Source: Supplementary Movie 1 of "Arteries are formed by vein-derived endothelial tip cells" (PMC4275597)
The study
The authors amputate fins of adult transgenic zebrafish, film the regrowing vessels in living, anaesthetised fish by confocal microscopy, follow individual endothelial cells, and test what chemokine signalling does in this process.

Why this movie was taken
It is the wild-type description of endothelial cell movement in the regenerate, starting 9 days after amputation, where a fin ray is bifurcating and has two arteries, a shared medial vein between them and two lateral veins (named along the bottom of the panels). Green: nuclei of all endothelial cells (fli1a:nEGFP). Red: RFP preferentially in arterial endothelial cells (flt1:RFP). The same recording is shown four times, left to right: no labelling, circles, dots, dots with tracks. Dot colours give each cell's origin: white, lateral veins; blue, medial vein; pink, artery. One frame every 15 min for about 24 h; printed clock in h:min:s. No scale bar in the shown frames.

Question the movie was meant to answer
How do endothelial cells starting in arteries and in veins move as the vessels regrow, in what directions and how far, and where do they end up?

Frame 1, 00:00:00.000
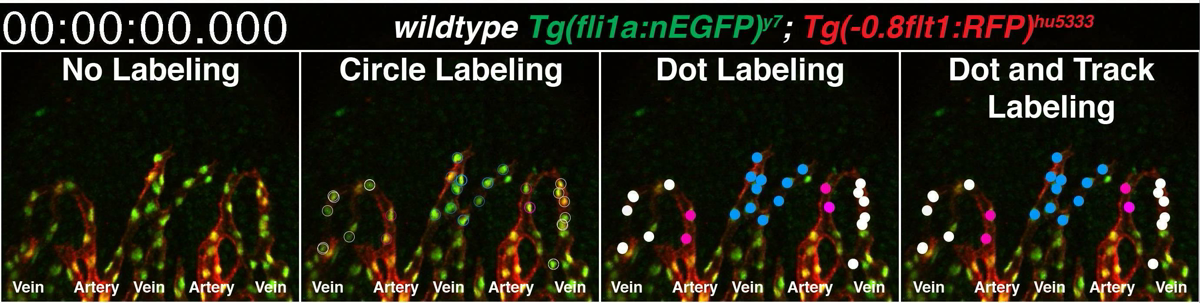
A branching fin ray is rebuilding its blood supply behind the advancing tip of the regenerate. In an intact ray, arteries carry blood toward the fin margin and veins return it. Here two arteries, strong in flt1:RFP near the base, alternate with a shared medial vein and two lateral veins. Endothelial cells line these tubes, and fli1a:nEGFP marks each nucleus, so individual cells can be followed. In other growing vessels, leading cells extend processes while followers maintain the tube. The open question is whether arteries lengthen from their own cells or recruit cells from veins, and which way each population moves.

At nine days, growth is well under way but incomplete. The medial vein's cells form two sprouts reaching into tissue without visible vessels, and thin processes extend beyond the foremost nuclei, as expected of invading tips. Laterally, an arch joins each artery to its neighbouring vein, probably a perfusable loop, though flow is not visible and the arch does not show which vessel built it. One medial sprout carries clear flt1:RFP while the other is dim. Its cells, assigned to the vein, may already be acquiring arterial character; alternatively, the reporter may be active in some sprouting cells, as it is only preferentially arterial, or the sprout may be linked to the left artery, since a weaker strand runs from it down to that artery's base. No movement can be judged yet.

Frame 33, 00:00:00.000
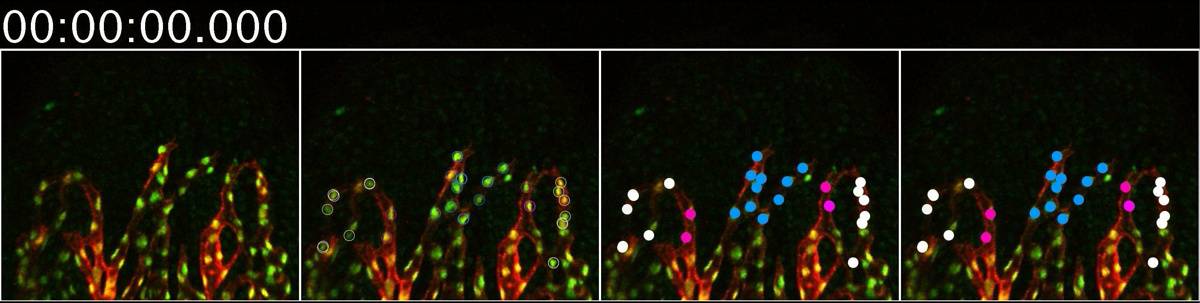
The endothelial cells have not moved, because the clock still reads zero and this is the same time point held on screen. Every tracked nucleus and sprout process keeps its place, so nothing can yet be said about direction or speed.

With the vessel names gone, the proximal vessels are easier to compare. The arterial trunks carry strong flt1:RFP, and the one on the right splits around a gap and rejoins. Between the trunks, the medial vein's cells near the base have bright fli1a:nEGFP nuclei but little RFP, whereas the longer sprout from that vein is clearly RFP-positive. The second medial sprout, heading toward the right artery, is nearly as advanced yet as dim as the base. Several tracked cells of lateral-vein origin in the right-hand arch overlap strong RFP, while most in the left vein are weak. Being near the growth front is therefore not enough to give RFP. Early arterial character in some venous cells would fit, as would a continuous link with the artery or an overlying vessel, and a still image cannot separate these.

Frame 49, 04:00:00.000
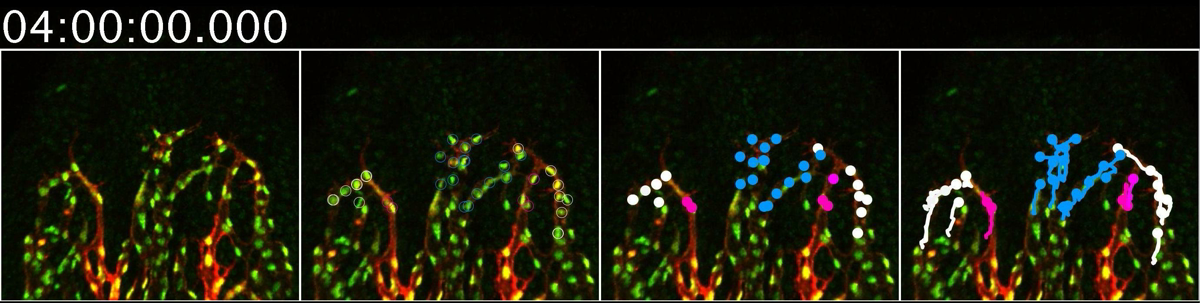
Lateral-vein cells now climb to the growth front and turn toward the artery, while cells of different origins divide. On the right, the lateral-vein leader crosses the top of the arch, reaching the arterial side by about 2 h, so this arch is travelled from vein to artery; on the left, followers catch up with a leader that advances little, though a process already points distally from it.

Medial-vein cells split their efforts: some spread at the sprout tip, which advances no farther than the dim tissue around it, while a chain heads for the right artery, its lead nucleus ending beside the lateral-vein leader. Fusion or a shared lumen is not shown.

The nuclear reporter briefly fills a cell's body and an extra nucleus then appears, as expected when the nuclear envelope opens in mitosis. An artery-derived cell on the right does this from about 2:30 and a lateral-vein cell from about 3:15. Artery-derived cells nevertheless advance little: the right ones shuffle back and forth, while the left ones creep distally. Probably a guidance cue draws venous cells toward arteries, though crowding from proliferation could also push them.

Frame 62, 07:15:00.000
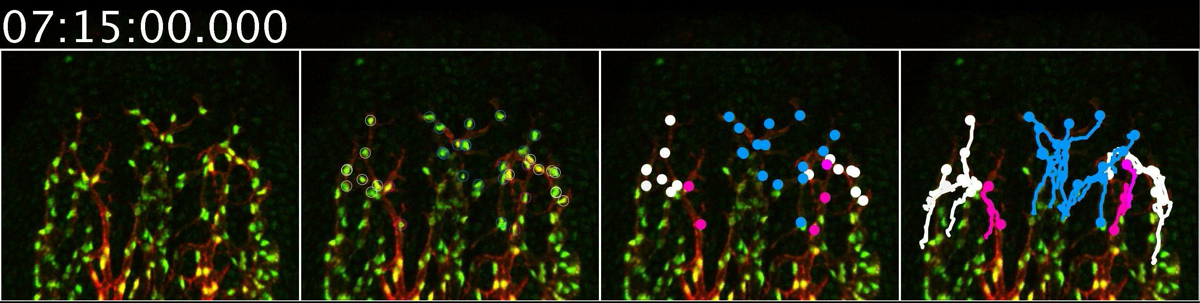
A venous cell now divides at the front and its daughters part ways. On the left, the lateral-vein leader enters mitosis at about 4:15, its reporter filling a body that reaches from the distal process toward the artery. By 4:30 it has two nuclei: one daughter leaves after about 5 h and climbs along the existing process, with a follower from a neighbour that also divides, while the other stays and ends beside the artery's foremost cell. One venous cell thus feeds both outgrowth and the arterial end, so venous origin alone does not fix direction.

At the medial sprout, leading cells fan out on separate branches, the right-hand one moving fast until about 5 h and then slowing. Their own movement is largely sideways, because the surrounding dim tissue shifts distally more than half as far, probably as the regenerate grows.

On the right, one medial-vein cell from the chain reverses and travels proximally beside the artery, and the lateral-vein leader curls down on the arterial side. Artery-derived cells spread apart on both sides, and the most proximal right one starts moving steadily toward the base. Near the left artery's tip a branched RFP-positive process extends; its cell of origin is unclear. Proximal movement argues against crowding alone and suggests guidance, possibly by flow or chemokine.

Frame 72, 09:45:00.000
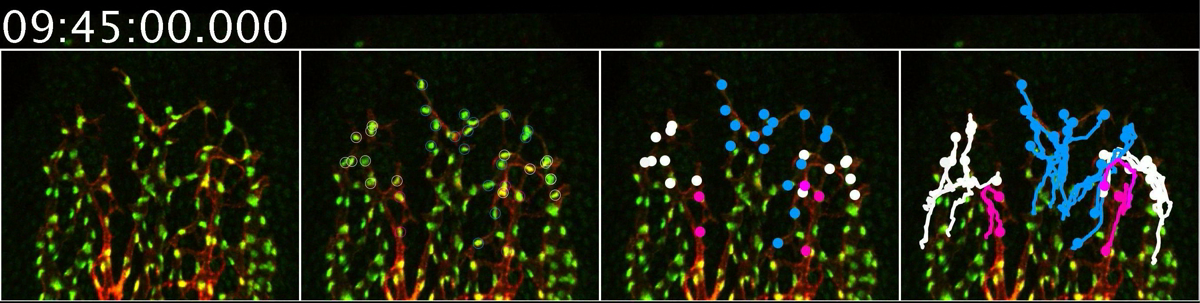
One branch of the medial-vein sprout now dominates outgrowth. From about 7:45 its leader migrates distally behind a thin process, with followers strung along the branch, while the right-hand tip stalls. Such unequal tips are common in angiogenesis; local guidance or tip competition may explain it.

On the right, cells of all three origins now move proximally. An artery-derived cell crosses the arch by about 9:00 and descends close to the lateral-vein leader, on the side facing the medial vein. A second medial-vein cell follows the first down. That first cell angles away from the arterial trunk along a thin process, and by about 9:15 it reaches a junction with an RFP-positive side branch, so it may still be entering the arterial network. This convergence favours a shared cue, probably flow or chemokine, over a venous-specific programme, though a shared track would also suffice.

On the left, the lateral-vein daughter that stayed near the artery reaches its tip by about 8:30 and stays, while its climbing sister stalls and a follower catches up.

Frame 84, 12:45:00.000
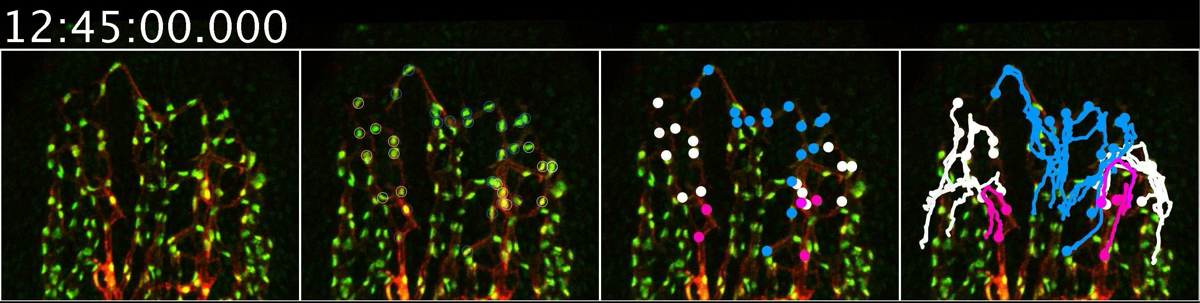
Venous sprout tips now turn back toward the arteries after growing distally. The leader of the dominant medial branch slows near its summit, crosses it by about 11:45 and descends toward the left side, while its follower climbs to the apex. A hooked process had already pointed that way by about 10:45, so the turn was probably steered from the tip.

The right-hand tip that had stalled also reverses, moving proximally from about 10:15 to the right arch as followers replace it. On the left, the former lateral-vein leader and its neighbours bend medially and proximally toward the artery, while a different lateral-vein cell, which began more proximally, climbs distally past them after 11:45. The dim tissue around all these cells is still shifting distally, so the reversals run against it and must be active migration.

Venous cells thus trace arches on both sides, though connection to the arteries is not shown. Because the medial tips appear blind-ended, flow is a less likely cue there; an arterial attractant, perhaps a chemokine, fits better. Artery-derived cells drift slightly proximally and still lead no distal growth.

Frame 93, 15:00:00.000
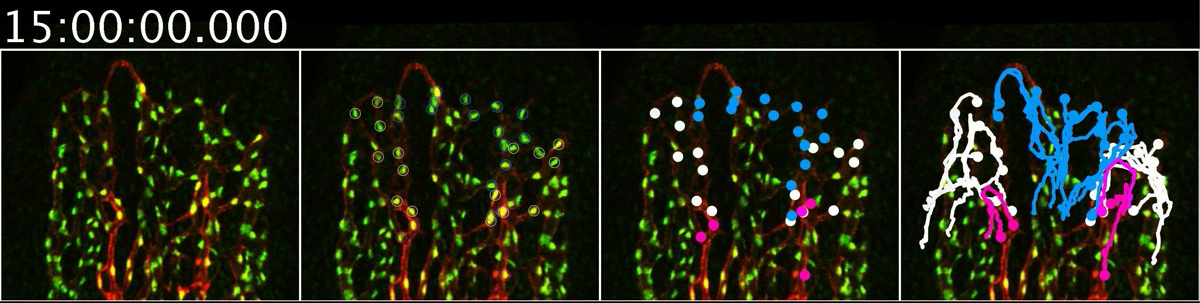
On the left, cells from two veins are converging on a path that leads down to the artery. The medial-branch follower crosses the apex by about 13:30 and descends behind its leader, leaving an RFP-positive arch while further medial-vein cells gather at its base. The lateral-vein leader stops climbing and turns toward them as another lateral-vein cell moves up behind. Below, lateral-vein cells file proximally, and one follows an artery-derived cell down the artery's tip. That arterial cell moves proximally while the adjacent RFP-marked bend stays put, so it migrates rather than being carried by tissue growth. Venous cells are therefore probably extending the artery from its distal end, though wall integration and a lumen are unresolved.

On the right, the most proximal artery-derived cell keeps descending. A lateral-vein cell moves distally after 14:30, following a process visible from about 14:00, so veins still supply new tips. The medial-vein cell that had angled away loses its track after 14:00, leaving its fate unknown.

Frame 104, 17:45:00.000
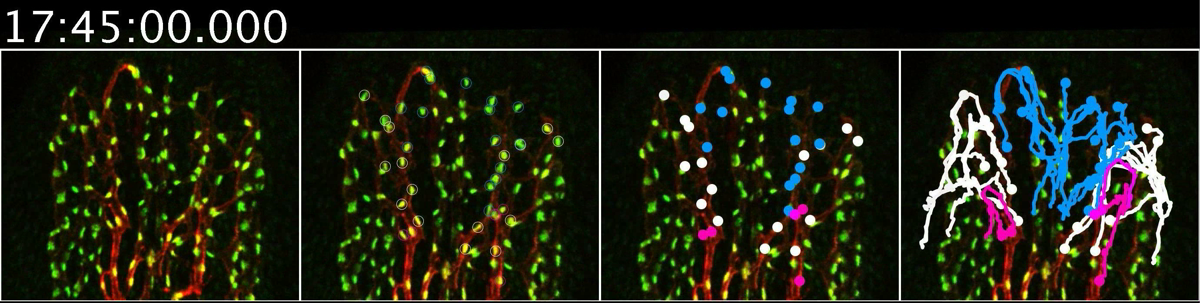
On the right, lateral-vein cells are now moving deep into arterial territory. Two migrate steadily proximally past a medial-vein cell and an artery-derived cell that barely move, so neighbours with the same surroundings respond differently and bulk tissue drift cannot explain the movement. One descends alongside the arterial trunk and the other takes an oblique RFP-positive branch, with a third starting after it by 17:15. Another approaches the artery from its lateral side.

On the left, the medial-branch leader descends toward the artery, mostly by 16:30, as two followers reach the apex by 17:45. Their nuclei overlap strong RFP, consistent with arterial identity but also with sprouting. A lateral-vein cell resumes distal climbing while others file proximally.

Left artery-derived cells shift little, so venous cells provide most of the traffic. This fits persistent guidance, perhaps chemokine. If these segments are perfused, proximal movement in an artery would be against flow; in zebrafish embryos, endothelial cells migrate upstream in venous vessels but not in arterial ones (PMC6294260), so flow could still act on cells that respond like venous ones.

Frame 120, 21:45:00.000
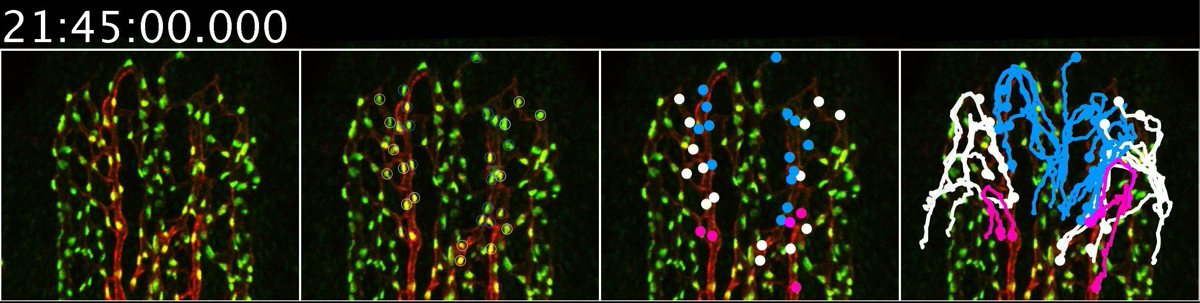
Venous cells now line up as distal extensions of both arteries. On the left, medial-vein cells file over the apex and down the arch, and another beside it moves laterally into line after 20:30, while lateral-vein cells, including the former climbing leader, bend inward to the same path. The flt1:RFP-positive path runs nearly unbroken from arterial trunk to apex, so venous cells have probably lengthened the artery, though perfusion is not shown.

On the right, a column of medial-vein cells shifts modestly proximally toward nearly stationary artery-derived cells. Distally, three medial-vein cells draw together by 20:30, as lateral-vein cells climb and then turn medially. A process spans toward the medial sprout by 20:30 and a lateral-vein nucleus moves into it by 21:45, suggesting a new venous arch, but fusion is unproven. Another lateral-vein cell climbs toward the medial group.

Meanwhile a medial-vein cell steadily leads a new sprout distally, so outgrowth continues while earlier leaders become arterial recruits. Opposite movements within each venous population suggest position, not origin alone, sets direction.

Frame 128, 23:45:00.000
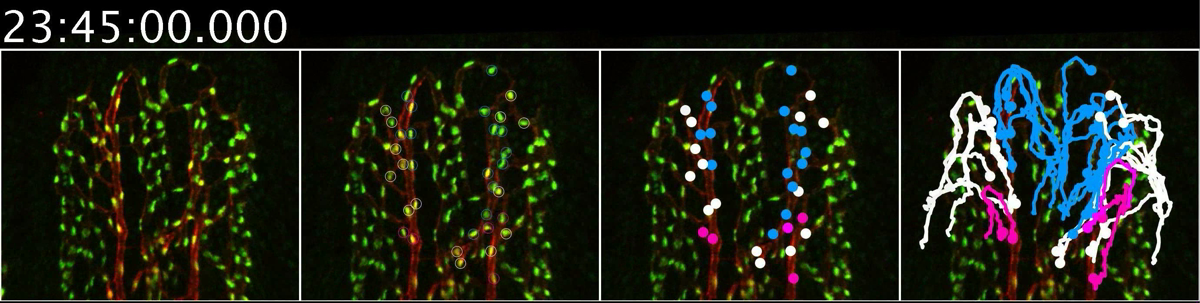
Another venous leader gives up distal growth and turns toward an artery. The medial-vein cell leading the newest sprout passes its summit early in the interval, then slows while heading toward the right artery. A thin process now arches from its sprout toward the lateral-vein leader, which edges medially to meet it as a second lateral-vein cell moves inward after 23:00. This looks like an arch forming from two veins, mirroring the left side; fusion and perfusion remain unproven.

Lower on the right, a medial-vein cell moves proximally past artery-derived cells onto the oblique RFP-positive branch by 22:45, then pauses, so that route is not exclusive to lateral-vein cells. In the column above, two medial-vein cells descend slightly while a neighbour leaves distally after 22:45, so guidance is not uniform.

On the left, venous cells mostly settle along the arterial path, with slight proximal shifts. Artery-derived cells barely move. Over the day, veins supplied the advancing cells, many ending along arteries, probably through a shared attractant such as a chemokine, which this movie does not test.

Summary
In the regenerating ray, veins supply the endothelial cells that advance, and many of these cells then turn back to line up along arteries. At 0 h, medial-vein sprouts led growth, and flt1:RFP marked one of them. By 4 h, lateral-vein cells had climbed their tubes, and the right-hand leader had crossed toward the artery; cells were also dividing. At about 4:15 the left lateral-vein leader divided: one daughter led a new sprout, the other joined the artery's tip. From about 7:45, one medial branch outgrew the others; its leader crossed the apex by 11:45 and descended on the left, with followers behind it. By 17:45, lateral-vein cells on the right had moved proximally into arterial territory past nearly stationary neighbours. By 23:45, cells from two veins lined a nearly continuous RFP-positive path extending the left artery, while a medial-vein leader in a newer sprout was turning toward the right artery. Artery-derived cells divided but led no sustained outgrowth. Repeated outgrowth and reversal thus probably lengthen arteries with venous cells. A shared attractant, perhaps a chemokine, could guide them: in the authors' companion movie of a cxcr4a mutant, venous tracks run distally with almost no return. That is one fish, and flow could contribute in perfused segments.

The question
The movie answers the question clearly for direction and relative travel, but only partly for final fate. Tracked vein-derived cells first move distally, then commonly arch toward arteries and move proximally (4:00, 12:45, 17:45): of 24 venous tracks lasting at least 15 h, 18 ended clearly proximal to their farthest point, against none of 26 in the mutant movie. Venous cells typically advanced about a quarter of the panel width and at most about half; artery-derived cells advanced about a tenth. The dim surrounding tissue also shifted distally, mostly before 15 h, accounting for roughly two-fifths of a typical venous advance, probably as the regenerate grew; the reversals cannot come from this. By 23:45 many venous cells lie along both arteries, with others still in distal sprouts or arches. Left artery-derived cells end near where they began. The right ones end more proximally, one after moving distally, over the arch and down its other side, another by about a quarter of the panel width. Absolute distance cannot be given without a scale bar. Only selected cells are tracked, one track ends early, and neither wall integration nor stable arterial identity is resolved.

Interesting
First, one medial-vein sprout carries flt1:RFP at 0 h while the other, nearly as distal, is dim, and the later left arch is strongly positive by 17:45, before its cells settle along the artery. Arterial character may begin during sprouting, or the reporter may respond to sprouting itself or to a link with the artery. The timing is fairly secure, its meaning uncertain. Lineage tracing with independent arterial markers and Notch reporters would separate these.

Second, cells of the same origin, even sisters of one division, move in opposite directions, and leaders reverse after an apex. Position or changing responsiveness may set direction. The behaviour is clear, the cause speculative; loss of reversal in the cxcr4a mutant movie points to the chemokine receptor but not to where the signal acts. Mosaic receptor loss, local ligand sources and simultaneous imaging of flow and cell polarity would test it.

Third, medial- and lateral-vein cells converge on one left arterial path, so an artery may be a mosaic of cells from different veins. Convergence is clear, lasting incorporation only probable. Photoconverting each vein in a different fish, then imaging lumens and junctions days later, would test this.

